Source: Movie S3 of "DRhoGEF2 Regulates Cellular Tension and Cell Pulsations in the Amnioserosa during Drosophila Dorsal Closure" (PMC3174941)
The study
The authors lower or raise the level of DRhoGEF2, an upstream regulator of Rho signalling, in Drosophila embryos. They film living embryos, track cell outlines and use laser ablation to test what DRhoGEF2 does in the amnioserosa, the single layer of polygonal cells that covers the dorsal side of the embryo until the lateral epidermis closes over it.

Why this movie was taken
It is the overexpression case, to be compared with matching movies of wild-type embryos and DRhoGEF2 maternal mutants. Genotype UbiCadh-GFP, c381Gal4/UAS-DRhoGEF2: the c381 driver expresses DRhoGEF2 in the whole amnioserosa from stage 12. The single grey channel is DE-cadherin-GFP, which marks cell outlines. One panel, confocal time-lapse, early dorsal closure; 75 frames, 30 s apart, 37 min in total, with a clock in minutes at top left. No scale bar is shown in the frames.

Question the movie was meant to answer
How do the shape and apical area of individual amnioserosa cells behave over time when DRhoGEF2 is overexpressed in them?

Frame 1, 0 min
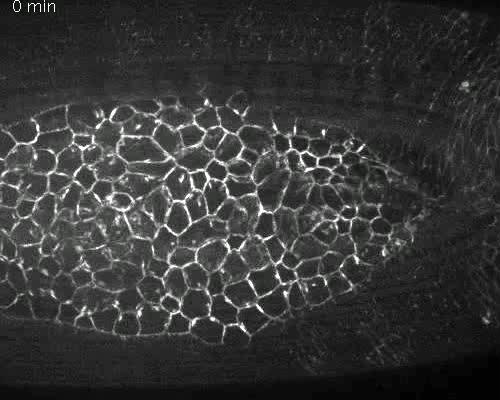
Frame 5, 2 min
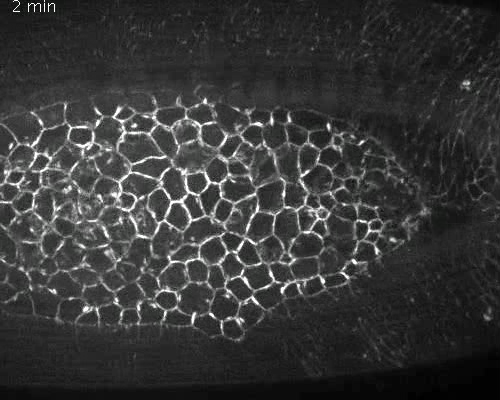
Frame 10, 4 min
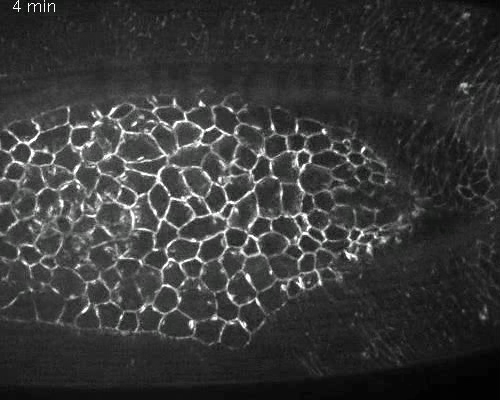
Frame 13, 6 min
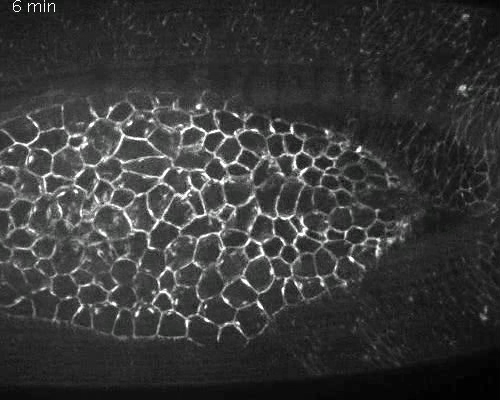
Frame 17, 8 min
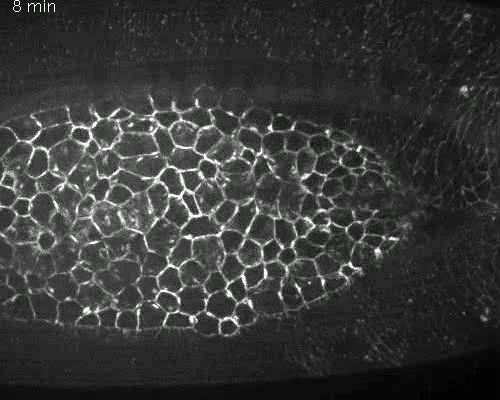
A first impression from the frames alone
The same patch of the sheet repeatedly dilates into very broad, dark, faint-bordered cells. A group of two to four cells in one place appears very broad with faint borders at about 0-1, 6-9, 13-15, 23-25, 30-32 and 37 min, with compact, well-outlined cells there between several of these episodes. Note 18 followed one pair through about a seven-minute cycle. Unlike hazy expanding cells elsewhere, this patch stays dark. Overall, neighbours are in phase no more than chance, so a recurrent local group would be an exception. Inference: it could be a mechanically soft or weakly contractile spot, a small synchronised cluster, or a patch that dips out of focus each cycle. Cell identity across all episodes is not established.

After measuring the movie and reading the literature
Two big neighbouring cells pulsing; not special
The patch that seems to widen again and again is mainly two unusually large touching cells beating at the tissue's normal 6-8 minute rhythm; only 2 of the 6 listed episodes are clear joint widenings, and 33 of 169 other touching pairs are at least as well in step.

What could not be tested comes first. Stiffness, myosin in these cells and sheet height cannot be measured in this single-channel movie, and the patch cannot be repeated in another embryo. The claim below covers 93 tracked cells and 170 touching pairs in one embryo.

Amnioserosa cells expand and contract in cycles; with DRhoGEF2 overexpressed they are small and cycle slowly. The first reader noticed a place toward the canthus where very broad, faint-bordered cells kept reappearing, and suggested a soft spot, a synchronised cluster or a focus dip.

The sighting is partly right. The same two touching cells, 147 and 156, sit at its core from first frame to last. They are not wide together each time, though. Judged against each cell's own range, they dilate jointly in 2 of the 6 listed episodes, at 23-25 and 30.5-32.5 min; 125 of 170 touching pairs do so at least as often. At 13-15 min 156 is narrow and 157, which never touches 147, is wide.

What draws the eye is size. The two cells rank 90th and 84th of 93 in mean area yet fluctuate less than most in proportion. Faint borders on expansion are the rule, in 89 of 93 cells, and the dimness mostly follows position toward the canthus.

Synchrony is ordinary: whole-movie correlation 0.30, rank 34 of 170, p 0.18 against time shifts, and phase locking at chance. Planted synchrony is detected. Several measures lean the other way: correlation 0.59 after 15 min (rank 14 of 170, shift p 0.10), groups including 127 in the top 5-6%, a lagged 0.65 between 147 and 157 that no shift reached, and a rise to 0.41 when four bad frames are dropped. None is decisive: the window was picked afterwards, the cells in the lagged pair do not touch and one trace has segmentation errors. A small chance of late local synchronisation remains.

A focus dip is unlikely, since adjoining cell 182 runs in antiphase and the images are described as projections, but without z-stacks it is not excluded. Softness is unsupported rather than disproved; Fig 2 shows varied recoil but no map.

All seven figures were viewed. The paper plots single-cell cycles and calls pulsations asynchronous; I found no mention of the patch. Transient in-phase ribbons of amnioserosa cells are already stated in PMC4656187. Nothing new is shown here.

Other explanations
1. Specially synchronised local cluster, about 0.08. For: late r 0.59, triple and quad in the top 5-6%, 147-157 lagged r 0.65. Against: 2 joint episodes only, shift p 0.80; no comparison of touching cells reaches p<0.05; whole-sheet maxima in shifted data exceed these groups; the late window was chosen after seeing the trace.

2. Soft or weakly contractile spot, about 0.03. For: large mean area and low relative amplitude. Against: 147 still goes from 1201 to 520 px. Untested: nothing here measures stiffness. Fig 2 gives ablations of 18 overexpressing cells, not mapped by position, with a wide spread of recoil, so cell-to-cell mechanical variation is possible.

3. Focus or z dip, about 0.02. For: borders dim on dilation; Fig 6B' shows only single-cell sections and cannot settle sheet height. Against: adjoining cell 182 is in antiphase (r -0.63); 89/93 cells dim likewise; images are z-projections unless otherwise specified.

4. Different cells each time: rejected for 147 and 156 as occupants; true in part for who is wide (156 narrow at 13-15 min).

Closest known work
Nearest: PMC4656187 (Machado 2015; passages opened), which states that cell shape fluctuations are 'transiently coordinated into characteristic lines or ribbons of cells that are in phase' (citing an earlier study) and compares correlated and anti-correlated neighbours. Same: transient in-phase neighbours. Differs: not DRhoGEF2 overexpression, no recurrent spot. Left as new: nothing shown.
PMC3174941 (source, opened): same period and large relative amplitude; no neighbour analysis found.
PMC3997421 (opened): altered contractility by other transgenes; passages read say nothing on neighbour synchrony.
PMC3722180 (opened): mentions pulsatile activity only.
The original ribbon study was not found in the open search.

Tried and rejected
Fixed-position area map: not outstanding once scaled by mean area. Absolute-area joint episodes (sum >1500 px): 147-156 has 7 and 54 pairs have at least 3, but this measure favours large cells, so it was replaced by own-percentile episodes: 2 for 147-156; 81 of 170 pairs have at least 3, against 73.9+/-5.7 by shifts. Lag-allowed correlation: 147-156 0.32, 93/170 as high, p 0.43; 127-147 0.25, p 0.80. Angle to AP axis: no effect (0.04, -0.05, -0.01). First WT/mutant segmentation discarded; the coarser one remains weak. A first version of the lag test stopped because 147 and 157 never touch. Episode windows single out 147 (rank 1/93), but they were chosen by looking at this patch. General side result in this movie: touching pairs spread more widely in r than shifts give (SD 0.336 vs 0.285+/-0.013, mean near zero), i.e. some in-phase and some antiphase coupling.

